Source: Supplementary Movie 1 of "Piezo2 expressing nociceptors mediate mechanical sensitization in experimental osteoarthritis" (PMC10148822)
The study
The authors delete the mechanosensitive ion channel Piezo2 from nociceptors (Nav1.8-Cre mice) and test what this does to responses to mechanical force and to pain behaviour in mouse models of joint pain.

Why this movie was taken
It is the control recording (Nav1.8;GCaMP6s, Piezo2 intact), paired with a second movie of a Piezo2 conditional knock-out mouse. Single greyscale panel: the exposed right L4 dorsal root ganglion of a naive adult male mouse under isoflurane, seen by in vivo two-photon microscopy. Nav1.8-lineage sensory neurons express the calcium sensor GCaMP6s (brighter when calcium rises). The movie covers baseline (the first frame is labelled BL), then 30 g and 100 g of force applied to the knee with calibrated forceps. Per the methods, images were taken at 0.7 Hz, with 30 baseline frames, and for each force 10 frames before, 10 during and 10 after. That would fit the file's 90 frames, but the exact frame of each change is not stated. No clock is visible in the frames seen. Scale bar 100 µm.

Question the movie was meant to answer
Does calcium in these neurons change when force is applied to the knee, in which cells, and does it differ with the force?

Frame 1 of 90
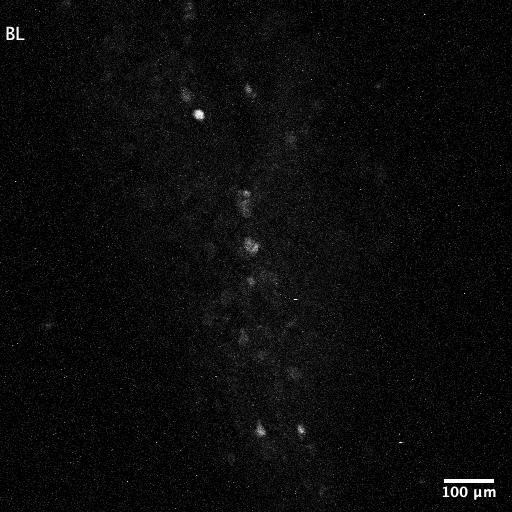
The L4 dorsal root ganglion holds the cell bodies of sensory neurons that each send one axon branch out to the hindlimb and another into the spinal cord. Nav1.8-lineage cells, mostly nociceptors, carry GCaMP6s here. When force deforms a knee ending, mechanosensitive channels such as Piezo2 are thought to let cations in and depolarise it. If threshold is reached, sodium channels including Nav1.8 drive spikes toward the cord. Spikes also invade the soma, where voltage-gated calcium channels open, so somatic GCaMP6s reports firing that began centimetres away. The experiment asks which somata respond to 30 g and 100 g with Piezo2 intact; since L4 also serves skin and muscle, probably only a minority will be knee afferents.

At baseline the ganglion looks largely quiet. Most labelled neurons are barely above background, as expected if low resting calcium keeps GCaMP6s dim, and they are probably more numerous than they appear. A few somata, roughly 20–30 µm across and so of small to medium size, stand out, including one very bright cell and a dimmer pair at the opposite end of the field. These could be firing spontaneously, expressing more sensor, lying better in focus or, for the brightest, holding abnormally high calcium; one frame cannot separate these.

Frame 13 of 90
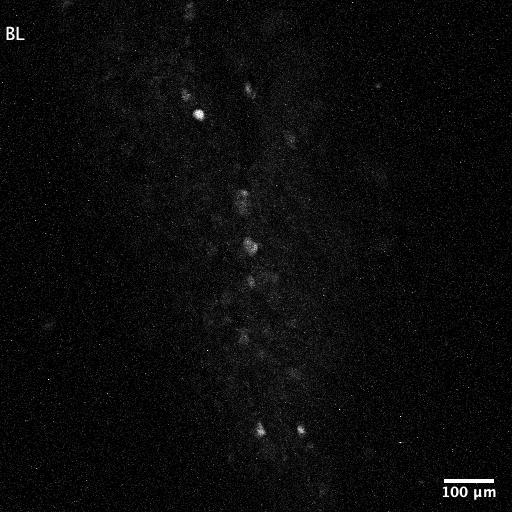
The ganglion stays almost at rest, but one small Nav1.8-lineage neuron probably fires briefly. A faint soma near the distant pair brightens to a peak about 4 s into the baseline, then sinks back and keeps fading; its neighbours hold steady, so this looks like a weak, spontaneous calcium transient. No other soma shows a rise that exceeds frame-to-frame noise over these 12 frames, about 17 s at the stated 0.7 Hz. Such sparse activity is expected of uninjured afferents; under anaesthesia, only a few percent of L4 neurons were spontaneously active in other mice [PMC11058805].

The steadiness narrows the earlier options for the brighter cells. A burst of spikes should load the soma with calcium and make GCaMP6s rise, then decay over seconds, yet the mid-ganglion cells and the distant pair hold their level. Their glow therefore more probably reflects sensor level, focus or stable resting calcium. The brightest soma is also constant, which would fit chronically raised calcium, perhaps in a stressed cell, or heavy expression; part of it is at display saturation, so small fluctuations could be hidden. Isolated single spikes could also be missed in any cell.

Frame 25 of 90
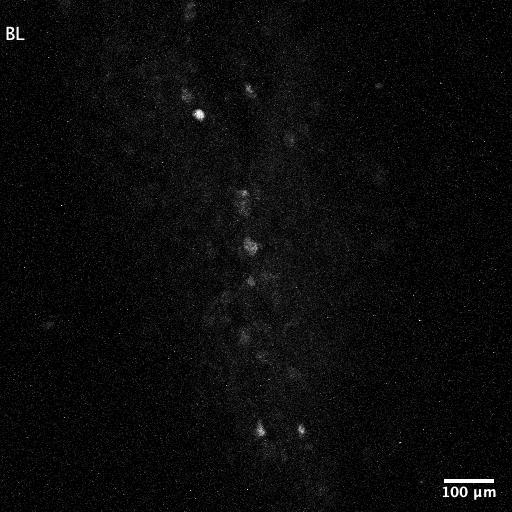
Most Nav1.8-lineage neurons remain at rest, still under the baseline label. The one exception is winding down: the faint small soma near the distant pair, which flared in the first seconds, has faded gradually into the background. Its calcium or focus has returned to a low level and it has not fired visibly again. No other soma brightens or fades beyond its flicker between neighbouring frames. The faint somata around the mid-ganglion cells hover at the noise limit throughout, which fits living but silent neurons whose low resting calcium leaves GCaMP6s mostly unbound.

The longer quiet period makes slow rhythmic bursting unlikely in the brighter cells, though sparse single spikes could still go unseen, and isoflurane may be damping some activity. The cells also hold their positions and relative brightness, so there is no sign of focal drift or bleaching large enough to imitate a strong response. A soma that rises well above this level when the knee is squeezed could therefore reasonably be read as an evoked response, except perhaps in the brightest cell, where near-saturation could mask a rise.

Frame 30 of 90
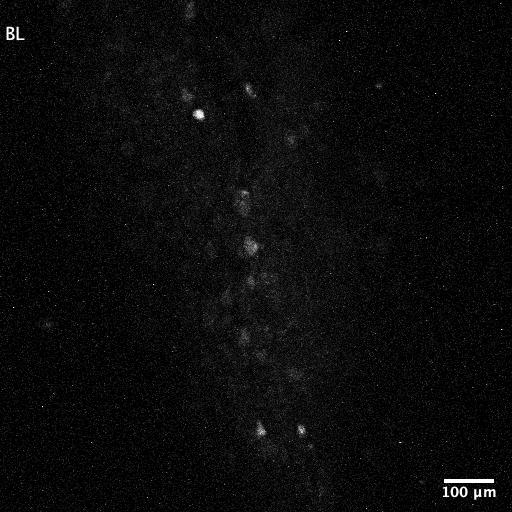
The Nav1.8-lineage neurons stay quiet to the end of the 30-frame baseline. Over these last 7 s or so, no soma shows a calcium rise that outlasts the flicker between neighbouring frames. The mid-ganglion cells, the distant pair and the brightest soma all hold their level, and no dark cell appears.

Across about 41 s, only the faint soma near the pair showed a visible transient, which suggests that nearly all of these knee, skin and muscle afferents are receiving too little drive to fire sustained bursts. Piezo2 is intact in these mice, so its presence alone does not produce obvious activity at rest. That fits a channel that opens mainly when the membrane is deformed, although this movie has not yet tested that. Knee afferents still cannot be told apart from the others, because resting brightness does not reveal what a neuron innervates; only a response timed to the squeeze could suggest it.

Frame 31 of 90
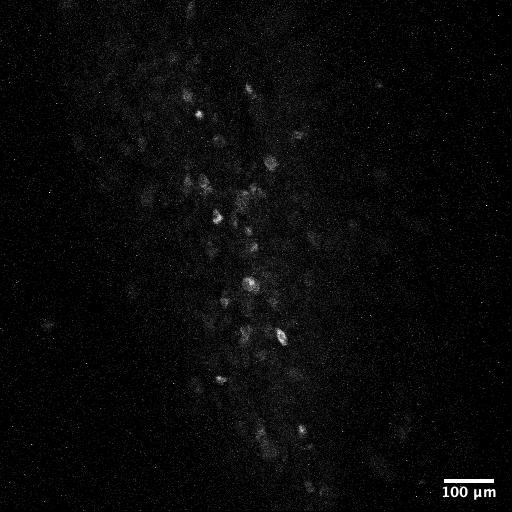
Two things probably change together as a new recording segment opens: a slightly different depth or imaging setting brings different neurons into view, and some neurons have recently fired. The baseline label disappears and, within one frame, fifteen or so somata brighten around mid-ganglion. The rim-bright cell rises about fivefold from background, and the small soma below mid-ganglion about fourfold. At the same time the brightest cell loses about half its signal, a mid-ganglion cell about a third and one of the distant pair about half, while the background dims everywhere. Those losses point to a changed plane or setting, because a gain change or a burst of firing alone would not both darken and reveal cells.

The gains are less easily dismissed as focus. Several landmark cells keep their level and position beside somata that jump several-fold, and the overall signal is lower, not higher. Spikes fired in the gap, perhaps as the knee was handled or the forceps placed, would load such cells with calcium. One frame cannot separate the two; a true calcium rise should now decay over seconds with the cell's outline unchanged. By the stated protocol these are the frames before 30 g, so squeeze responses should be judged against this segment's own pre-force frames.

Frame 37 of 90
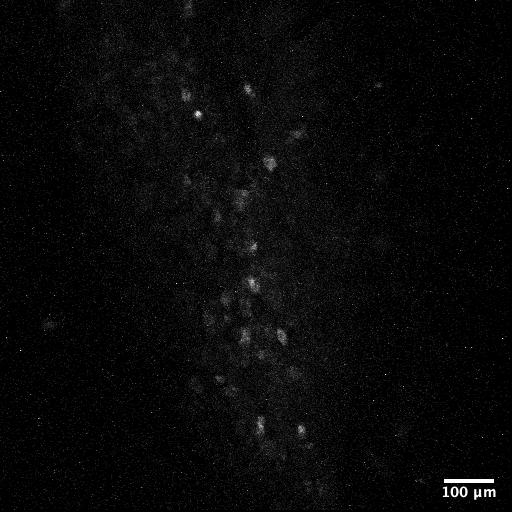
The somata that flared as this segment opened are now clearing calcium. Over about 9 s, the left mid-ganglion neuron, its neighbours, the small soma below mid-ganglion and the rim-bright cell lose much of their added signal along smooth decays lasting several seconds, as expected of GCaMP6s once spike-driven entry stops. The rim-bright cell keeps the same outline, about 34 by 17 µm, while its signal roughly halves, so it is dimming in place rather than leaving the focal plane. The large central soma seems to shrink because its round body fades around a small bright core that persists. The brightest cell, an upper mid-ganglion landmark and one of the pair hold their new level, which also argues against continued drift of the whole field.

These neurons therefore probably fired just before or as the recording restarted, perhaps when the knee was handled; the movie does not show what excited them. One soma of the distant pair brightens gradually instead, which could be weak activity or a local change in depth. No neuron shows a sharp rise, and by the stated protocol the 30 g squeeze has not begun, so responses will have to be judged against a falling baseline in these cells.

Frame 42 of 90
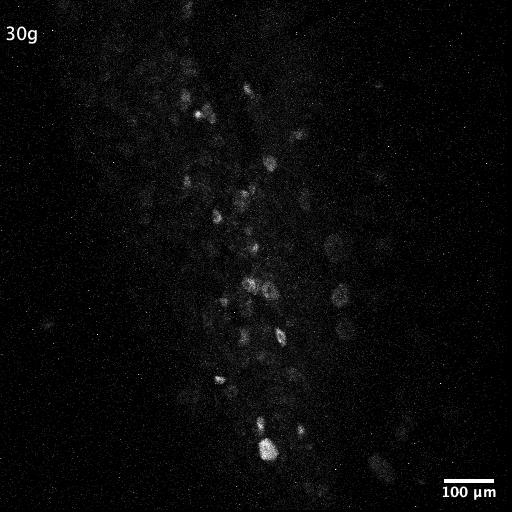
A subset of Nav1.8-lineage neurons now appears to fire as the knee is squeezed. Within about 3 s of the 30 g label appearing, the large soma beside the distant pair goes from barely visible to the brightest cell. The small soma below mid-ganglion rises one frame after the label, and several others, including larger cells along one flank and one beside the central soma, appear by the next. The rim-bright cell doubles in brightness without changing its outline, so it too is probably responding. Several of these cells had flared when the segment opened. The pair member beside no responder and other landmarks hold nearly steady, so a whole-field focal shift explains this poorly.

Spike trains from deformed endings would probably open somatic calcium channels, and calcium could build up over successive spikes, giving this steep climb. Staggered onsets may reflect different thresholds as force builds. Some responders are about 40 µm across, perhaps myelinated afferents: in mouse hindpaw skin, Nav1.8-positive fibres include about a third of Aβ and most Aδ mechanoreceptors, mainly high-threshold ones [PMC9990257]. The forceps also press overlying skin and muscle, so not all need be joint afferents, and Piezo2's share cannot be judged without the knock-out.

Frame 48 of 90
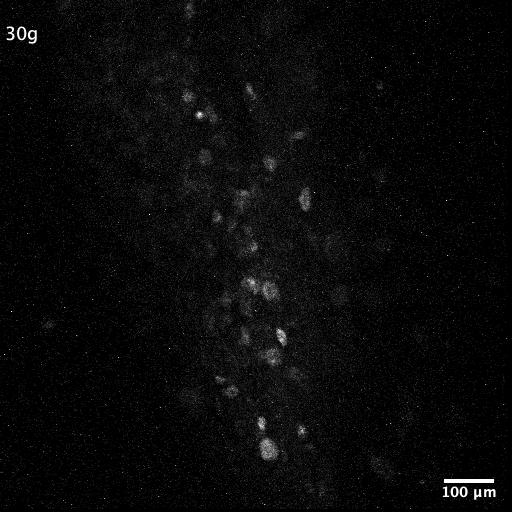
The responding neurons now appear to fire at different times, with early ones quieting as others start and a few holding on. The large soma beside the distant pair stays bright for about 6 s, then dims partway. The flank neuron brightens further, then fades almost to background from about frame 46, and the small soma below mid-ganglion also declines. In contrast, the large soma beside the central one holds a flat plateau, and the rim-bright cell barely falls. Meanwhile, a mid-ganglion soma emerges around frame 45 and persists, another flank cell climbs over the last two frames, and a soma beside the fading small one brightens at the end. Neighbouring landmarks hold steady, so focal drift alone is unlikely.

The 30 g label remains, so force is still being applied. The plateaus fit continuing spikes; the fading suggests that firing adapts in other cells and calcium is cleared faster than it enters. Piezo2 typically inactivates within tens of milliseconds in other work, so seconds-long decline probably reflects ending mechanics, spike adaptation and GCaMP6s decay. Late starters may have higher thresholds or follow slow tissue creep or forceps movement. An uneven hand-held squeeze could also explain the sequence.

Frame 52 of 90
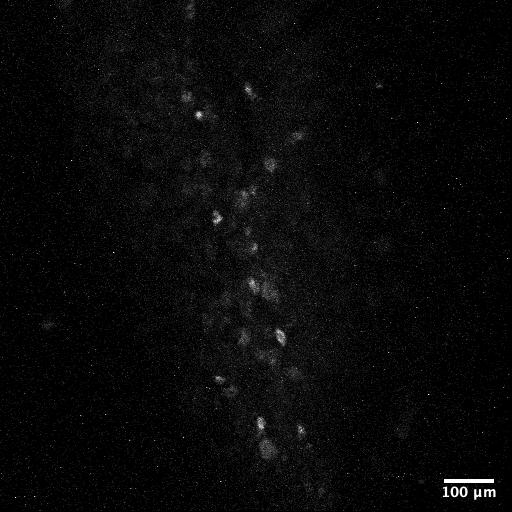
The squeeze-driven neurons appear to stop firing as the 30 g force is released, while a few small ones fire at the release itself. The large soma beside the distant pair first climbs again, reaching a second peak in the last labelled frame, then dims steeply over the two frames (about 3 s) after the label disappears. The late mid-ganglion soma and the large one beside the central soma also fade, while the pair holds steady. With less spike-driven calcium entry, pumps and buffering probably clear the soma, and GCaMP6s dims as calcium unbinds.

The second peak means that the large neuron had not simply adapted; it probably fired a new burst as the grip shifted or tightened. The late flank neuron behaves differently, losing most of its signal before release, so its burst was brief. In the opposite direction, the small soma below mid-ganglion, its neighbour and a small soma at the opposite side of mid-ganglion brighten within one or two frames of release. The first and last had also risen when the squeeze began, so their endings may signal changes in force, or be pulled by rebounding tissue. Slight movement of the ganglion could also contribute.

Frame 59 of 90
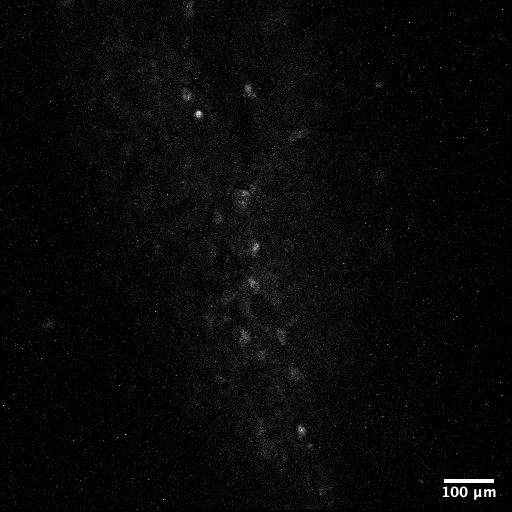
The squeeze-activated neurons appear to return toward rest over the 10 s after frame 52. The large soma beside the distant pair sinks close to background by about frame 55, with a decay of roughly 2 s, and the large soma beside the central one follows more slowly. The small soma below mid-ganglion first peaks at frame 53, about 4 s after the last labelled frame, then fades like the other release-activated cell. With no force to sustain firing, pumps and exchangers probably clear the somatic calcium, and the seconds-long tail fits slow GCaMP6s unbinding. Apart from these brief release transients, no neuron shows a sustained after-discharge.

The rim-bright cell fades gradually while keeping its outline, as it did before the squeeze, so slow calcium clearance explains it better than a change of depth. One member of the distant pair is less clear: it drops mostly between frames 52 and 55, while its partner persists. It could have been responding, or local settling could have moved it out of focus. Other somata holding their level argue against loss of focus across the whole field.

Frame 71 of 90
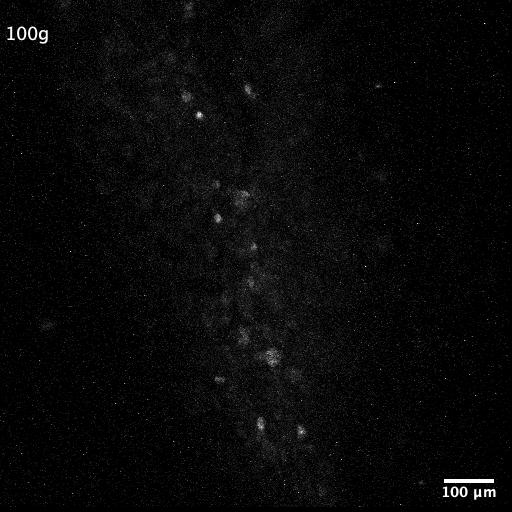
Some Nav1.8-lineage neurons probably fired in the gap before this recording segment and then clear that calcium. At frame 61 about ten mid-ganglion and flanking somata, including the small soma below mid-ganglion, light up together without the 100 g label. This time the background, the brightest cell and the upper landmark barely change from one segment to the next, so a new focal plane is a poor explanation. Many of the same somata flared when the 30 g segment opened. Most fade within a few frames, as expected of GCaMP6s once spike-driven calcium entry stops. Handling the knee or placing the forceps could have excited them, though nothing in the movie records it.

Two neurons behave differently: a large soma, about 35 µm across, strengthens after frame 61 and stays bright for more than 10 s, and a small soma higher up also holds its signal, which suggests continued firing. One member of the distant pair regains its signal gradually, so local depth may still be changing.

The 100 g label appears at frame 70. The small soma below mid-ganglion starts to climb over the first two labelled frames, the earliest sign of a response; other cells have not clearly risen.

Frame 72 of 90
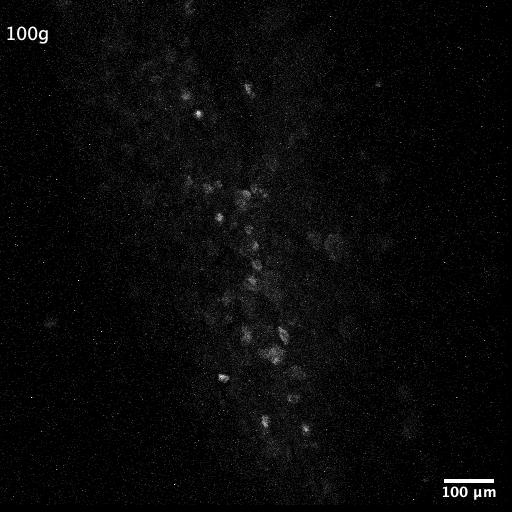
The 100 g squeeze appears to recruit many Nav1.8-lineage neurons almost together, about 3 s after the label appeared. Within one frame, about 1.4 s, roughly ten somata emerge through mid-ganglion and along the flank, including a faint flank cell about 40 µm across. The spindle-shaped, rimmed cell beside the large soma, which had fired at 30 g and then faded out, returns with the same outline. The small soma below mid-ganglion, already climbing, doubles. Stronger deformation probably brings more endings to threshold at once, and their spikes load the somata with calcium. Most new signals are still modest, as expected early in GCaMP6s's rise.

The ganglion also moves: the distant pair and nearby cells shift by about 8 µm, while cells at the opposite end barely move. The squeeze probably tugs the nerve or leg, so some faint newcomers may simply have entered focus. The pair stays similarly bright, which argues against focus explaining everything. Whether signals persist once the tissue moves back, then decay, should help separate firing from movement.

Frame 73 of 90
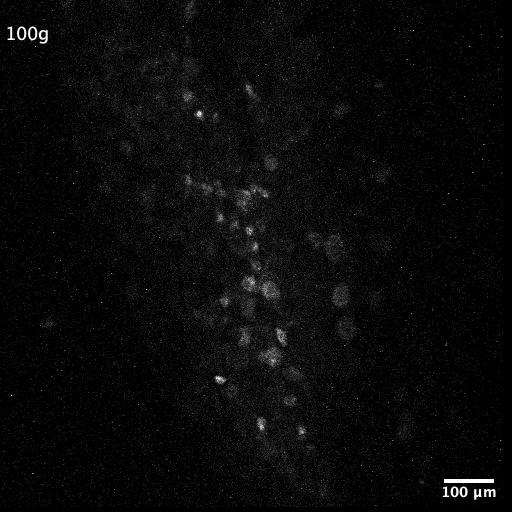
The 100 g response appears to be spreading to larger Nav1.8-lineage neurons about 1.4 s after the first recruits. A mid-ganglion soma nearly 40 µm across goes from barely visible to one of the clearer cells, its smaller neighbour brightens, and on the flank one large soma emerges from background while the faint ones beside it strengthen. These large somata had also responded at 30 g. A few dimmer cells appear toward the opposite end from the pair. Large somata often give rise to myelinated axons in other work, so some of these may be Aδ or Aβ afferents, though size alone cannot show this. Their later onset may reflect force still building, higher thresholds or slower calcium build-up in a larger cell body.

The tissue near the distant pair has moved back to about its starting position, undoing most of the previous shift. Even so, the cells that lit up in the last frame remain visible, and the rimmed cell and several small somata brighten further, while the pair holds steady. That favours firing over movement for the strongest newcomers. Those that entered view at frame 72 without climbing further remain ambiguous.

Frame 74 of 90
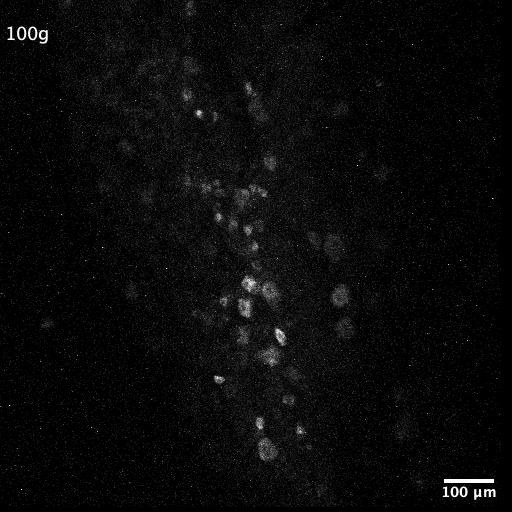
The 100 g squeeze appears to recruit another set of Nav1.8-lineage neurons nearly 6 s after its label appeared. The large soma beside the distant pair goes from background to clearly bright within one frame, and by position it is probably the neuron that dominated at 30 g. Its return would fit a knee-region afferent with a threshold at or below 30 g, although so far it does not outshine its neighbours as it did then. A mid-ganglion soma also jumps from barely visible to among the brightest cells, and a faint one appears toward the opposite end.

The cell above that mid-ganglion soma keeps climbing, as does the spindle-shaped cell, which gains about half its signal again within an unchanged outline; spikes are probably still loading both with calcium. The nearly 40 µm soma from frame 73 has already reached a plateau, as it did at 30 g, so entry and clearance may be in balance there. The small soma below mid-ganglion begins to dim. The pair shifts only a few micrometres without brightening, making movement alone an unlikely cause of the two largest jumps.

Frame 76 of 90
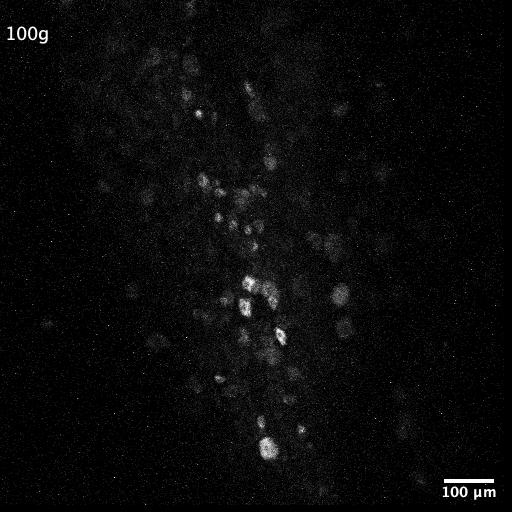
The 30 g responder beside the distant pair now appears to fire strongly at 100 g: its soma brightens sharply within one frame of the last note and holds that level in the next. This overtakes most neighbours, so the modest signal noted at frame 74 was only its early rise. A steep climb followed by a plateau suggests spikes are delivering calcium about as fast as the cell clears it, although GCaMP6s's slow decay could also sustain the signal for a few seconds.

Recruitment continues elsewhere: a small soma toward the far end of mid-ganglion brightens and stays up, another emerges against the nearly 40 µm cell, and a faint large soma appears on the opposite flank. Meanwhile, the small soma below mid-ganglion declines, perhaps because its firing has adapted under maintained force. The large soma that was bright before the squeeze also fades, so it does not follow the force. The pair stays put and, if anything, dims slightly, so better focus poorly explains the strongest rise, though the faint newcomers remain uncertain.

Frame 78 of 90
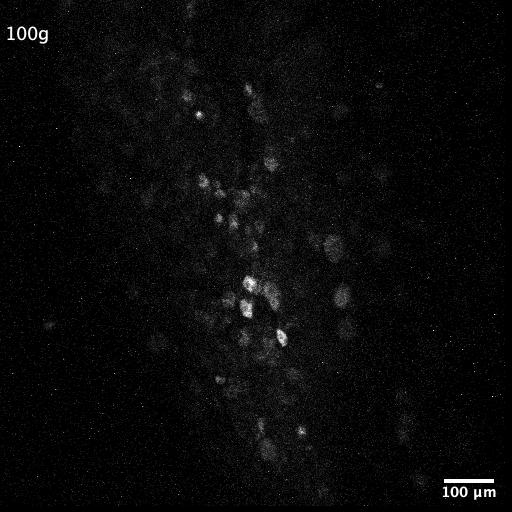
The strongest 100 g responder appears to have stopped firing, or slowed sharply, while the knee is still labelled as squeezed. The large soma beside the distant pair loses about half its brightness in one frame and most of the rest by the next, about 3 s in all. That matches the speed of its fall after the 30 g release, so calcium clearance is probably again outpacing spike-driven entry. The frame 76 plateau was therefore a brief peak, and in this neuron greater force has not meant longer firing. Its ending may have adapted, or the forceps may have shifted; spike failure under strong depolarisation is more speculative.

Other neurons follow different courses: the three brightest mid-ganglion somata stay bright and several faint recruits sink back. The largest flank cell, about 40 µm across, which joined at frame 72, is still gaining signal, so its firing probably continues. Slight depth change could contribute, since the pair member nearest the fading soma also dims, but its partner stays bright, so a uniform loss of focus is unlikely.

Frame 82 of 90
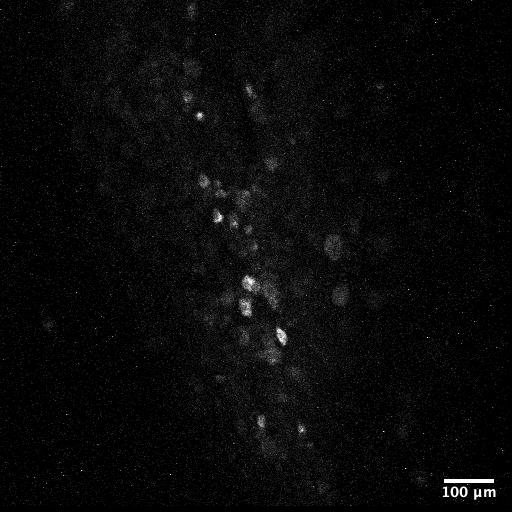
The 100 g squeeze ends without the abrupt collapse in firing that followed 30 g, mainly because the strongest responder had already quieted. The large soma beside the distant pair sinks further toward background over frames 79–82, as expected if calcium clearance continues. The label is gone by frame 81, yet most neurons barely change until frame 82, when the large soma beside the brightest mid-ganglion cell and the large flank somata dim together. Their delay could reflect calcium clearance and GCaMP6s decay after spiking stops. The brightest mid-ganglion somata and the rimmed, spindle-shaped cell largely persist, so the next frames should show whether they had a slow calcium tail or were not following force.

At release, other neurons do the opposite. A small soma higher in mid-ganglion brightens sharply at frame 82, a still smaller one beside it doubles, and the large soma below the rimmed cell partly re-emerges. The first also rose just after the 30 g release, so an off-response to unloading or tissue rebound is plausible. Cells near the pair jerk by a few micrometres at frame 81 and settle back, so movement could still contribute to some of these gains.

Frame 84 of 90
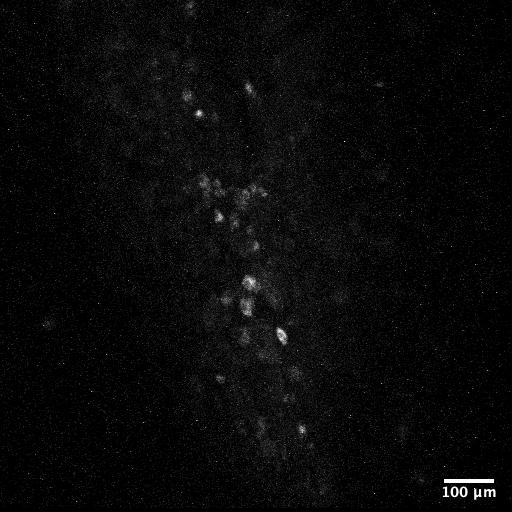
The larger Nav1.8-lineage neurons appear to return to rest after the 100 g release. Over about 3 s, both flank somata, about 40 µm across, fade stepwise to near background, and the elongated soma beside the bright mid-ganglion cell follows. This resembles the fall after 30 g, and probably reflects calcium being cleared once spikes stop and GCaMP6s releasing it. A thick soma should not easily leave focus with a shift of a few micrometres, which favours a calcium fall, unless only its edge was in view.

The release-activated cells do not sustain activity: the small soma that brightened at frame 82 dims, and the one below the rimmed cell is almost gone. The small soma below mid-ganglion joins them, doubling to a brief peak at frame 83, one to two frames after it would have felt the release, much as it did after 30 g. Repeating at both releases, these transients look more like firing to unloading than chance focal change, although a tug on the tissue could repeat too. One pair member sinks again. The rimmed cell and the two bright mid-ganglion somata lose about a fifth of their signal, slower than the large cells, so a slow calcium tail or continued firing remain open.

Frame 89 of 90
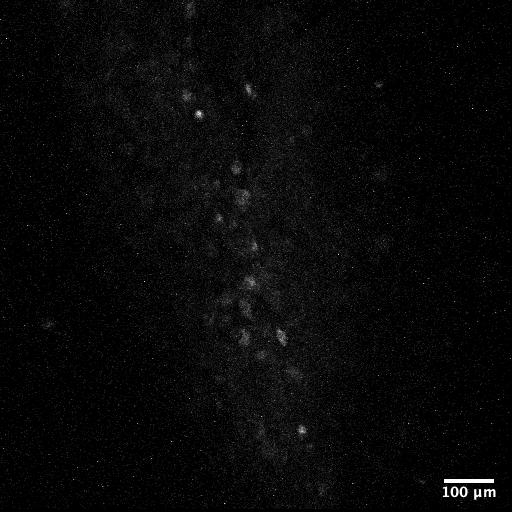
The mid-ganglion neurons that outlasted the 100 g squeeze are now losing their signal too. Over about 7 s, the two bright somata and the rimmed cell fade gradually to about half their level, which makes a stable resting signal unlikely. The rimmed cell keeps its outline as it dims, so slow calcium clearance fits better than a change of depth, with a decay near 10 s in the two bright somata against about 3 s in the large flank cells. In GCaMP6s recordings from other DRG neurons, decay lengthens with longer spike trains and depends on ER and plasma-membrane calcium pumps [PMC6709205]; these cells may have fired more, or a few late spikes may prolong the tail. No neuron flares sharply, so the squeeze leaves no obvious after-discharge. One small soma above the upper cluster emerges gradually, for reasons the movie does not show. Small bright cells at both ends hold.

Across the movie, a subset of Nav1.8-lineage neurons brightened with force: by one measure roughly 30 sites at 30 g and 50 at 100 g, about half of the 30 g sites recurring, although the strongest shared responder did not fire longer. Movement blurs the exact count, and Piezo2's share depends on the knock-out comparison.

